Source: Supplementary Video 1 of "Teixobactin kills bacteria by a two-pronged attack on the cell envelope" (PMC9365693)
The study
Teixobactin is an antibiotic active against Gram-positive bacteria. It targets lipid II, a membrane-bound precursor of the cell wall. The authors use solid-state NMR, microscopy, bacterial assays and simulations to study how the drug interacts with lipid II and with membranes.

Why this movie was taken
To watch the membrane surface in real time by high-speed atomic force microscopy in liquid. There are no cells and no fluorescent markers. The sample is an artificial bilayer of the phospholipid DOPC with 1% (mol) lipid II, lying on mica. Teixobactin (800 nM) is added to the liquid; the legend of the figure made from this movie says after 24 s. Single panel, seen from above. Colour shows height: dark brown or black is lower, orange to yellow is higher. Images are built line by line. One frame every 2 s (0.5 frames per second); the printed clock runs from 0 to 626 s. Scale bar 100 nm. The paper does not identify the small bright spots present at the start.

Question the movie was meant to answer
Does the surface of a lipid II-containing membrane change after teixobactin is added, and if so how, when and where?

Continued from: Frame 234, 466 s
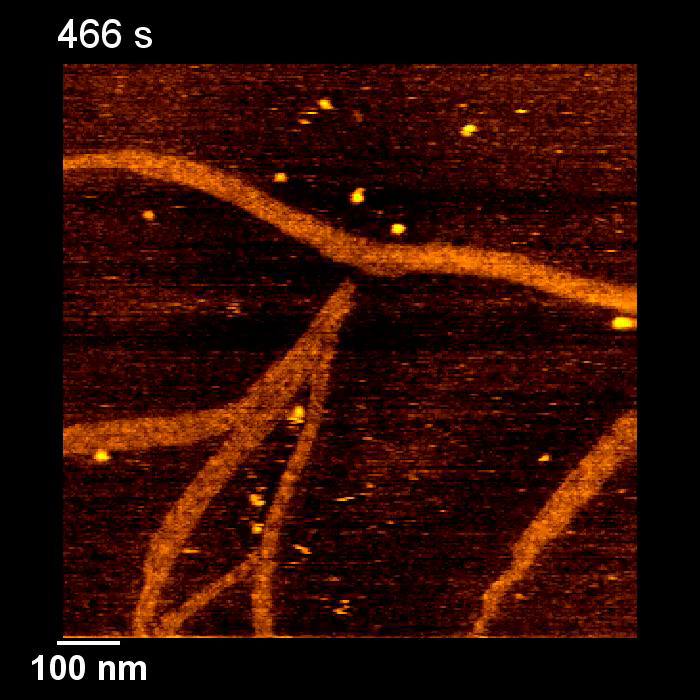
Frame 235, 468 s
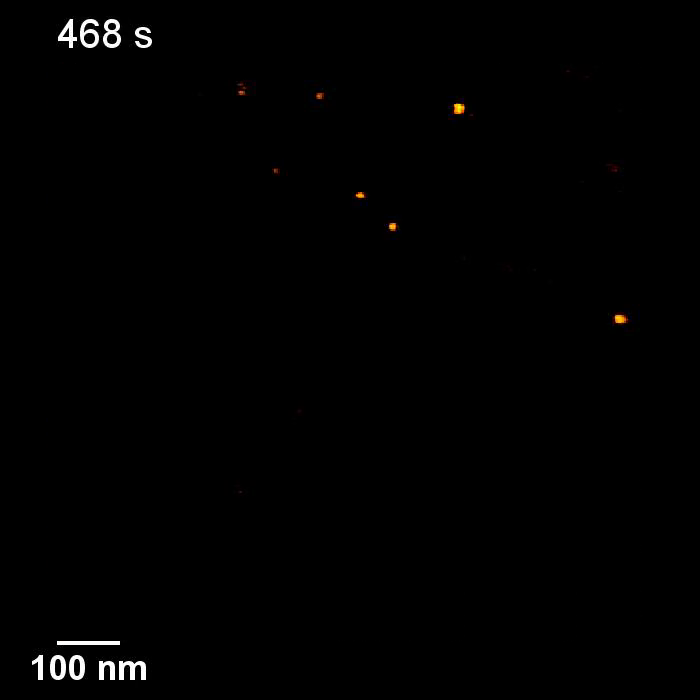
The presumed teixobactin–lipid II assembly has probably not changed; as at 344 s, the whole height signal has dropped below the display cutoff within 2 s, hiding the bilayer and nearly all the fibrils. Specks lie along the right half of the main band's course at 466 s, so at least that part is probably still in place. Wholesale disassembly would not be expected to spare those points while also making the bare bilayer vanish.

Several tall particles above the main band, one beneath its right end and one in the fork of the central fibrils stay within about 15 nm of their earlier places, so the same membrane area is being imaged. Others look mobile: one at the upper right is displaced by roughly 35 nm, and marks near the upper left and right edge have no clear counterpart at 466 s. The particle below the left branch is missing, but it could simply lie under the cutoff. Whether the shared stem's gap from the main band has closed or widened cannot be judged.

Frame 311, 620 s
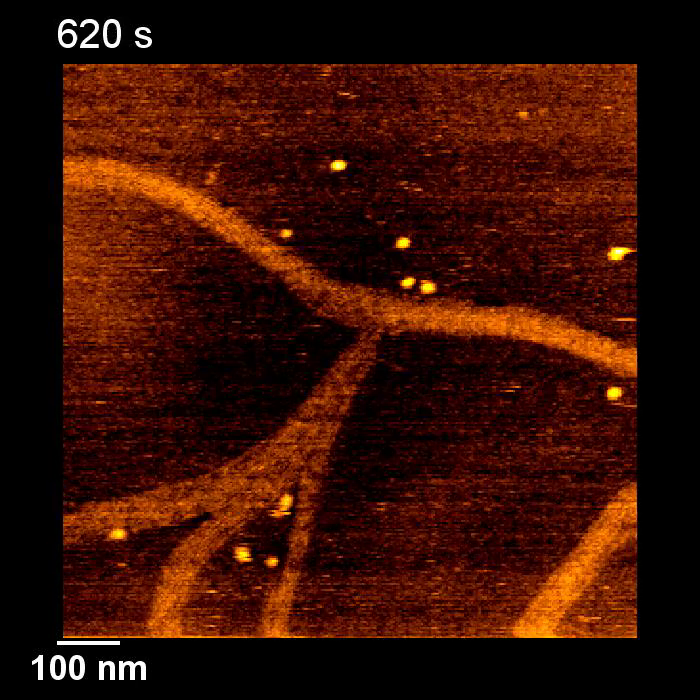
The presumed teixobactin–lipid II fibrils keep zipping together, with no growing tip left on open membrane. Once tracking returns at 472 s, the shared stem stays just short of the main band until about 494 s, touches it at 496–502 s and then mostly remains in contact, though noisy frames near 580–600 s blur the junction. Over nearly the same period the fork below closes like a zipper: the stem lengthens from about 160 nm at 482 s to 250 nm by 506 s, then changes little. It stays narrow at the main band, suggesting contact mainly at its end.

The right-hand bundle also broadens, from roughly 40 nm at 466 s to 55 nm by 514 s, whereas the main band stays near 40 nm throughout, so strands are still being added in some places and not others. By 620 s a few broad bundles remain in view.

The main band lies roughly 90–100 nm lower than at 466 s, but most of this shift follows the tracking losses at 468–470 and 540–542 s and moves fibrils and a right-edge particle alike. It is therefore displacement of the imaged area, which also carried the lower bridging strand out of view. Soft mounds come and go between bundles, and the bilayer shows no widespread holes. In bacteria, gathering lipid II into such assemblies would probably keep it from cell-wall synthesis.

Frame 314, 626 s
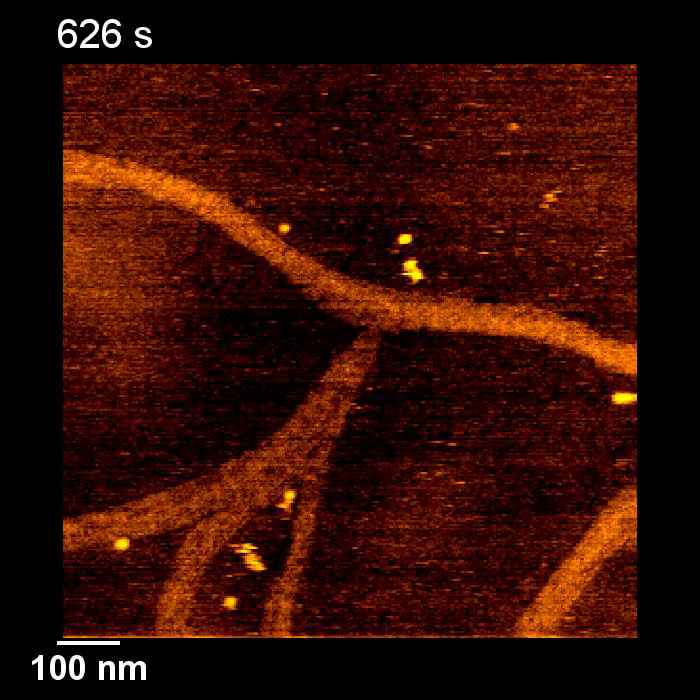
The presumed teixobactin–lipid II network holds steady over these last 6 s. The thick bundles keep their layout and approximate widths, and the shared stem touches or nearly touches the main band throughout, so this contact outlasts frame-to-frame flicker. The left branch and middle leg shift only about 10–15 nm, too little to separate gentle bending from drift. With no free tip in view, this stability cannot tell whether assembly has stopped, perhaps because free lipid II is running low, or continues outside the field.

The small protrusions remain far more mobile. One above the main band jumps nearly 90 nm away from it by 622 s and is absent by 624 s, having moved off or detached. Two near the junction change orientation and separation, then nearly touch at 626 s. Another wanders between the middle and right legs without crossing either, so fibrils may obstruct such particles, though one short track is weak evidence. The membrane between bundles still shows no widespread holes.

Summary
Teixobactin is known to bind lipid II, a lipid-anchored wall precursor free to diffuse in a fluid bilayer. Binding can therefore gather these molecules into larger assemblies without enzymes or cells. The membrane was flat at 0 s and showed no sustained response through 246 s; drug entry itself went unseen. Faint streaks were clear by 278 s, persisted and thickened, with several separate fibrils by 342 s. One tip advanced about 7 nm/s, probably as diffusing drug–lipid II complexes joined it. From 348 to 404 s fibrils lengthened, a new one appeared on open membrane (356 s), and neighbours zipped into bands. From 414 to 466 s they were mainly rearranging, with contacts forming, sliding and breaking. Between 482 and 506 s a fork zipped further and its stem regained the main band; the right-hand bundle also broadened. At 620–626 s a few broad bundles remained, with little further change. Whole-field signal losses, as at 240 and 344 s, were imaging interruptions. Identifying the fibrils as drug plus lipid II is an inference, since height does not reveal composition.

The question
The movie answers the question of visible change clearly, and that of cause only partly. After teixobactin was due, raised fibrils formed on a previously flat membrane. They were first clearly visible at 278 s, roughly 250 s after the stated addition, then grew at separate sites, branched and merged. The clearest comparison is 0 and 246 s against 342, 410 and 626 s. Membrane between fibrils showed no widespread holes, although small defects or thinning could be missed. The study's second movie, with 1 µM drug, also shows fibrils growing and joining on an initially smooth bilayer, so the assembly is repeatable. Neither movie contains a control without drug or lipid II, so they cannot prove that both are required. True drug arrival and any earlier, smaller complexes also remain unresolved.

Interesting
1. The long lag before quick growth suggests slow nucleation, and the first clear streak began beside a small depression. With a teixobactin analogue, lipid II oligomers form almost at once while large clusters take hours (PMC7275090), so small complexes may precede visible fibrils. A defect might favour nucleation, but slow mixing or a probe artefact is possible; confidence is low. Varying drug dose, mixing speed and defect density, over many fields, would test this.

2. Strands zip, separate and change partners (342–506 s), suggesting weak lateral contacts that let bundles reorganise. Bundles bowed apart at the left edge mostly while a tall mound lay between them (424–458 s), so membrane bulging may also move them. I am fairly confident of the rearrangement, but not of its mechanism. Teixobactin analogues with altered β-strand pairing, and repeats at lower tip force, would separate chemistry from probe pushing.

3. The main band reaches about 40 nm by 446 s and stays there to 626 s, while the right-hand bundle keeps broadening from about 30 nm (410 s) to 55–60 nm. In the 1 µM movie, bundles merge into sheets about 200 nm wide. A fixed width limit is therefore unlikely; local supply of strands or free lipid II may set the width instead. Confidence is moderate that widths differ, given tip broadening, and low for the cause. Varied lipid II content and longer imaging would test it.

